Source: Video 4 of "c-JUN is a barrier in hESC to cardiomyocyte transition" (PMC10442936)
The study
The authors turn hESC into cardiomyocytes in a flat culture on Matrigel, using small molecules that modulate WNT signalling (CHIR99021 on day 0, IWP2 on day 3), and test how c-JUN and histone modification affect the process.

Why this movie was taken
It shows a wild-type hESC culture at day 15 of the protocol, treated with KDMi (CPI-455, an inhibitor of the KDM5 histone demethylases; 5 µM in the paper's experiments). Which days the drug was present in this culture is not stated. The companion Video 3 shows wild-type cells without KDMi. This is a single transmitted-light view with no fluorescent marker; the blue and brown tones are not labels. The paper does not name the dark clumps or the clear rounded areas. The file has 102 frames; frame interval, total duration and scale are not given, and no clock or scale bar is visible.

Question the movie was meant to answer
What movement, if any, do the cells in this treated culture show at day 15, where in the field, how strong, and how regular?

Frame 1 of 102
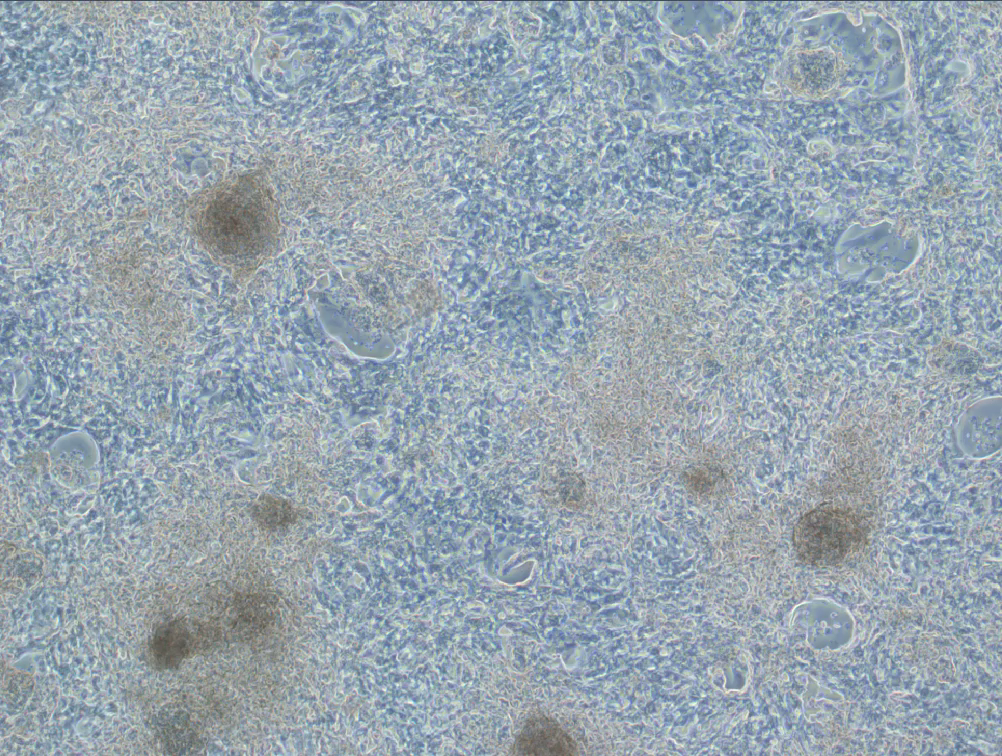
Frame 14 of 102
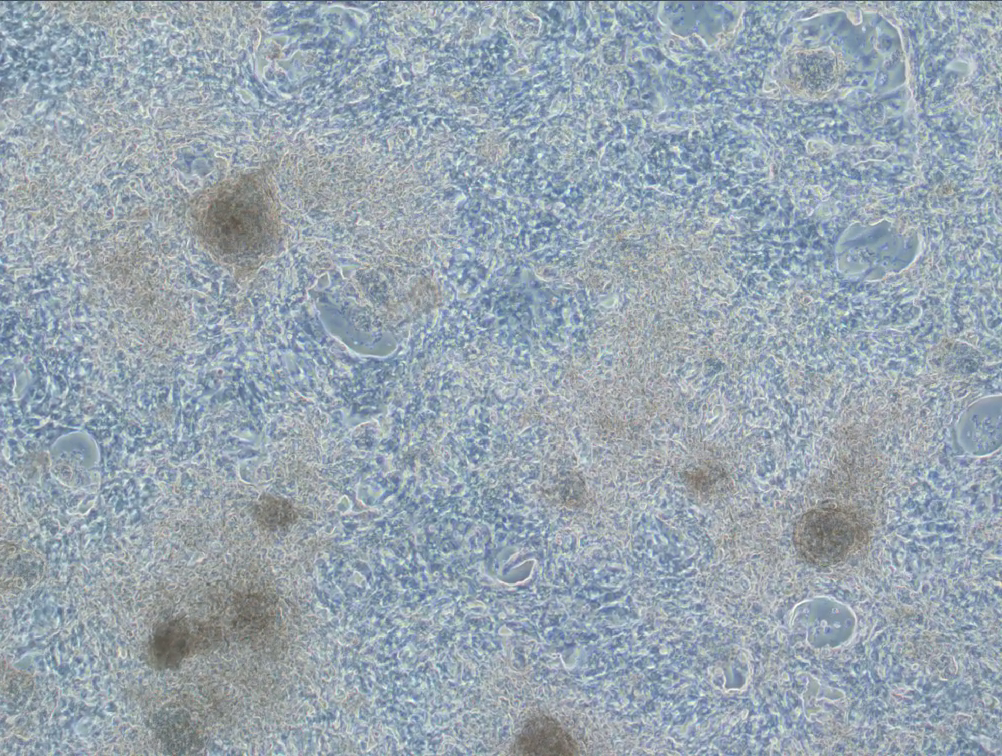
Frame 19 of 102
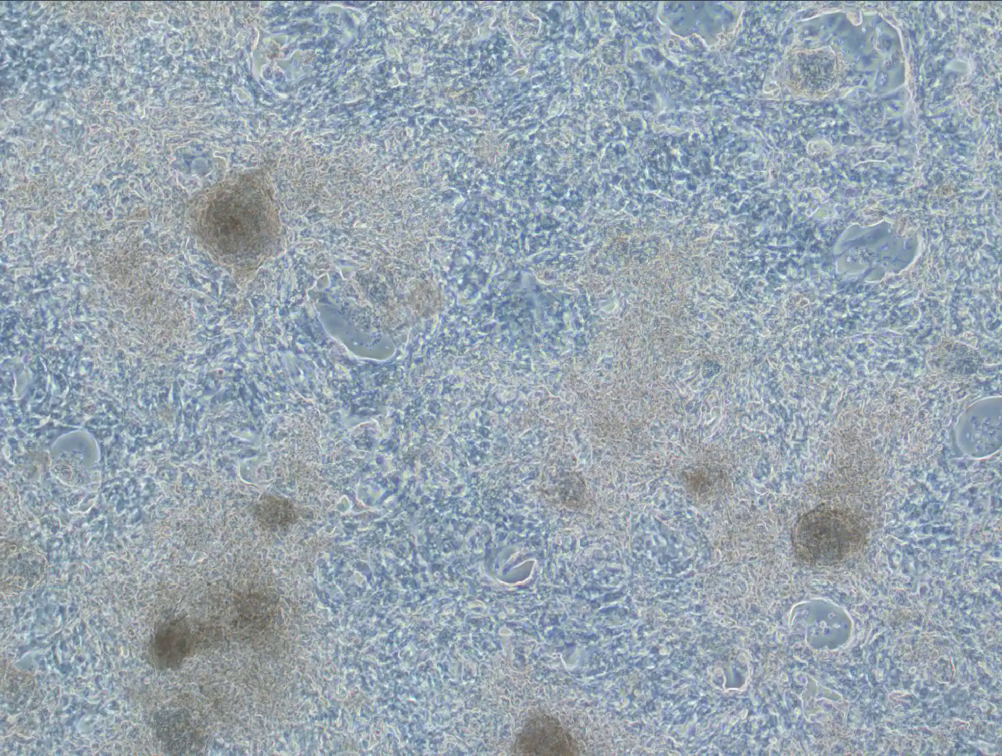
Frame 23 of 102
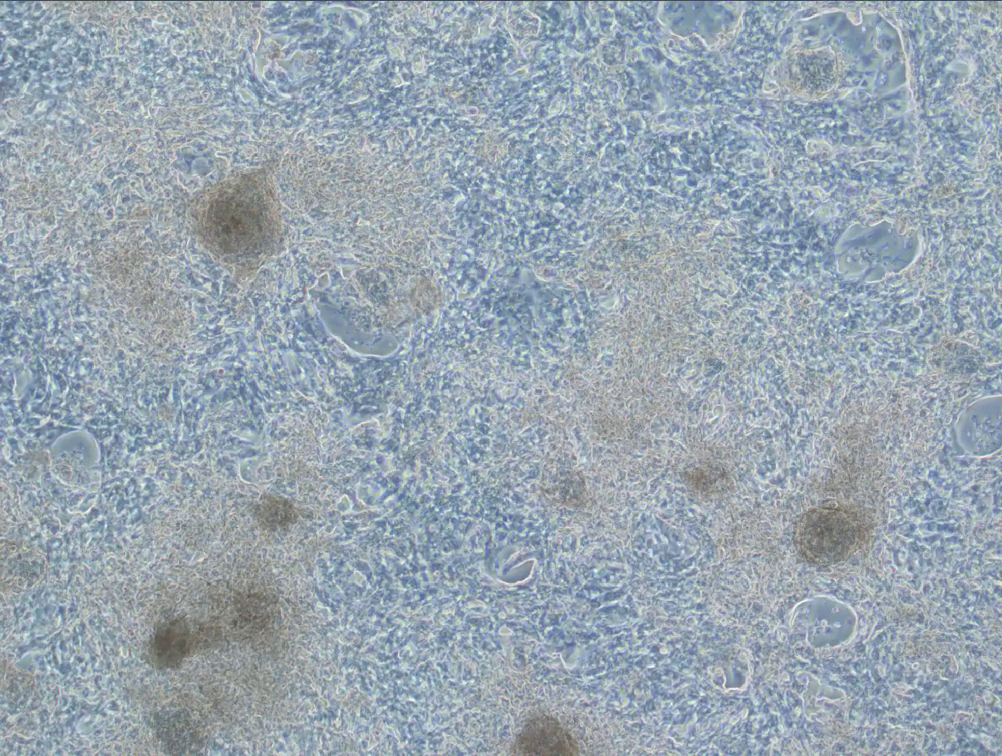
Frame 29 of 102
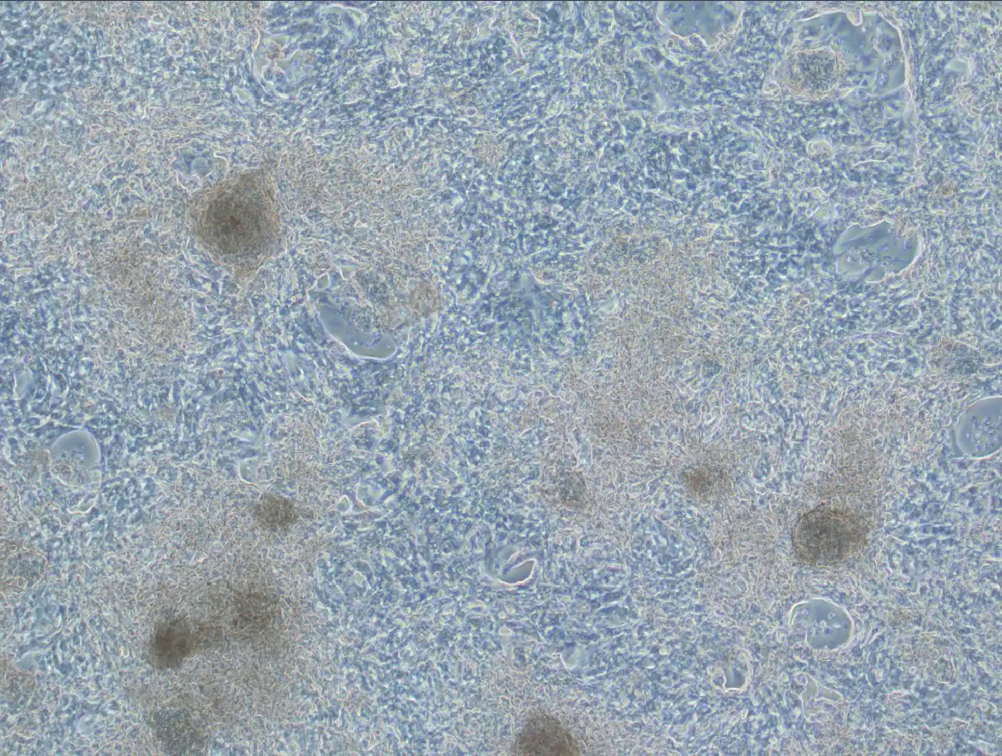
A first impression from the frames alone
The ten-frame pattern could be partly stroboscopic, and the movie itself can test this. A single identical beat lasting 3.3 frames would be sampled at three different phases and look like three different beats repeating every ten frames. This follows from sampling alone and rivals every block or locking explanation. Because the sequence is about 9.9 and not 10 frames, sampling phase should slip by about one frame over the movie, so a purely stroboscopic pattern should change which beat looks inward. The inward pull instead stays on the same third beat from 18-19 to 97-98, which argues against pure sampling, though the timing estimates are coarse.

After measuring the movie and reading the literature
Three-beat heart-cell rhythm is not a sampling illusion
In one film of a drug-treated sheet of human heart cells, a movement pattern repeating about every ten frames is not one identical fast beat filmed too slowly: it is a cycle of unlike beats, in which the lower-left area swings three times while the centre and right swing fully twice and then nearly skip.

Filmed heart cells can fool the eye: one fast beat, caught at three different moments, would look like three different beats. The first reader asked whether the ten-frame pattern in this KDMi-treated culture is that illusion, and proposed folding the movie both ways. Done, the answer is no, with two limits: there is no electrical record or frame interval, and this is one movie.

The test rests on a small mismatch. The strongest motion recurs every 3.29 frames, the full pattern every 9.87. Identical beats would put their overtones, reflected by the frame rate, near 0.392 and 0.088 cycles per frame; almost nothing is there. The measured lines form a ladder on the 9.87-frame cycle. Identical beats also require frames 23 apart to match better than frames 10 apart. The reverse holds, by a gap that 0 of 270 simulated strobed movies reach. With three overtones each, the three-beat fold explains 74% of motion against 43%, and wins in 300 of 300 tiles. Simulated true three-beat movies are recovered 30 of 30 times. Some checks were weak: single-beat folds with nine overtones tie, a flexible fold separates the models only narrowly, and windowed phases drift somewhat from exact locking.

Because the cycle is not a whole number of frames, sampling slides and draws out the beats. The lower-left clump and bottom edge swing three times in 10 of 10 cycles. The third swing stays below half range in 10 of 10 cycles in the right arc and centre and 9 of 10 in the upper left. Against a simple skip, the lower-right corner keeps a reduced third swing in 9 of 10.

This resembles 3:2 group beating, in which every third excitation fails to recruit part of the sheet. That is inference, at about 55%. Delays do not clearly lengthen before the weak beat, and uneven strength, two locked pacemakers or tugging remain open. A true beat close to once per frame would give the same samples, but would need a three-lobed contraction in one area and a two-lobed one in another.

Sampling still matters for single cycles: counting crossings finds 29 clump beats where about 31 are expected.

None of three companion movies shows the pattern, but only one treated movie exists, so the drug cannot be credited. The paper reports only stronger contractions, which its authors said were not measured; no figure opened plots motion. Whole-number rhythms are known in paced human heart-cell spheroids (PMC12900431) and in grafts on rabbit hearts (PMC12477673). What is new is one spontaneous example.

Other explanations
1. Pure strobing of one identical 3.29-frame beat. For: same near-ten-frame repeat, ties when many harmonics are allowed. Against: line positions, lag 23, simulated controls, fixed weak beat. About 3%.
2. True beat at 0.899 or 1.101 per frame, replayed in slow motion over ten frames. Samples alone cannot exclude it. Against: one beat would need three lobes at lower left and two plus a pause in the centre and right; V1-V3 beats are single-peaked. About 5%.
3. Three-beat variation in strength everywhere, with no failed activation. For: short, smaller middle beat in the clump; reduced but present third swing at the lower-right corner in 9 of 10 cycles. Against: third swing nearly absent in centre and right arc. About 20%.
4. Two pacemakers locked 3:2, or passive tugging of one area by another. Displacement cannot separate these from failed conduction. About 17% together as main cause.
5. Dropped, duplicated or shuffled frames. No duplicates or lasting phase steps; regular thinning at export untestable. It would change the time scale but not by itself make unlike beats. Under 3%.

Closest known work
PMC12900431 (opened in passages), nearest: human iPSC cardiomyocyte spheroids show N:M locking under periodic stimulation. Same: whole-number group rhythms in human stem-cell heart cells. Differs: optogenetic pacing of a spheroid with electrical timing; here a spontaneous sheet with regions of different beat number, motion only.
PMC12477673 (opened in passages): human engineered heart tissues on rabbit heart follow at 2:1 to 4:1, with a Wenckebach-like delay in at least one preparation. Same: one tissue following another at a ratio. Differs: graft and host, calcium signals, no 3:2 within one sheet in the passages read.
PMC3984432 (opened in passages; only references matched): label-free video analysis of beating cells.
PMC11604727 (not opened, search opening only): group beating known since 1873 in frog heart.
One search for CPI-455 or KDM5 with beating found no direct match. What is left as new is only the instance: a spontaneous three-against-two regional cycle in this culture.

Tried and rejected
Whole-frame brightness and raw frame differences (too coarse). High-harmonic single-beat folds and flexible kernels (do not discriminate). Phase neighbours at lags 3 and 7 expected near exact 0.30 per frame (0.95 and 0.98 of mean difference, no match). Lengthening delay before the weak beat (not shown). A plain 'right side skips' description: the lower-right corner keeps a reduced third swing in 9 of 10 cycles. Original file timestamps (not available). Beats per second and comparison of rate with V1-V3 (frame interval unknown).

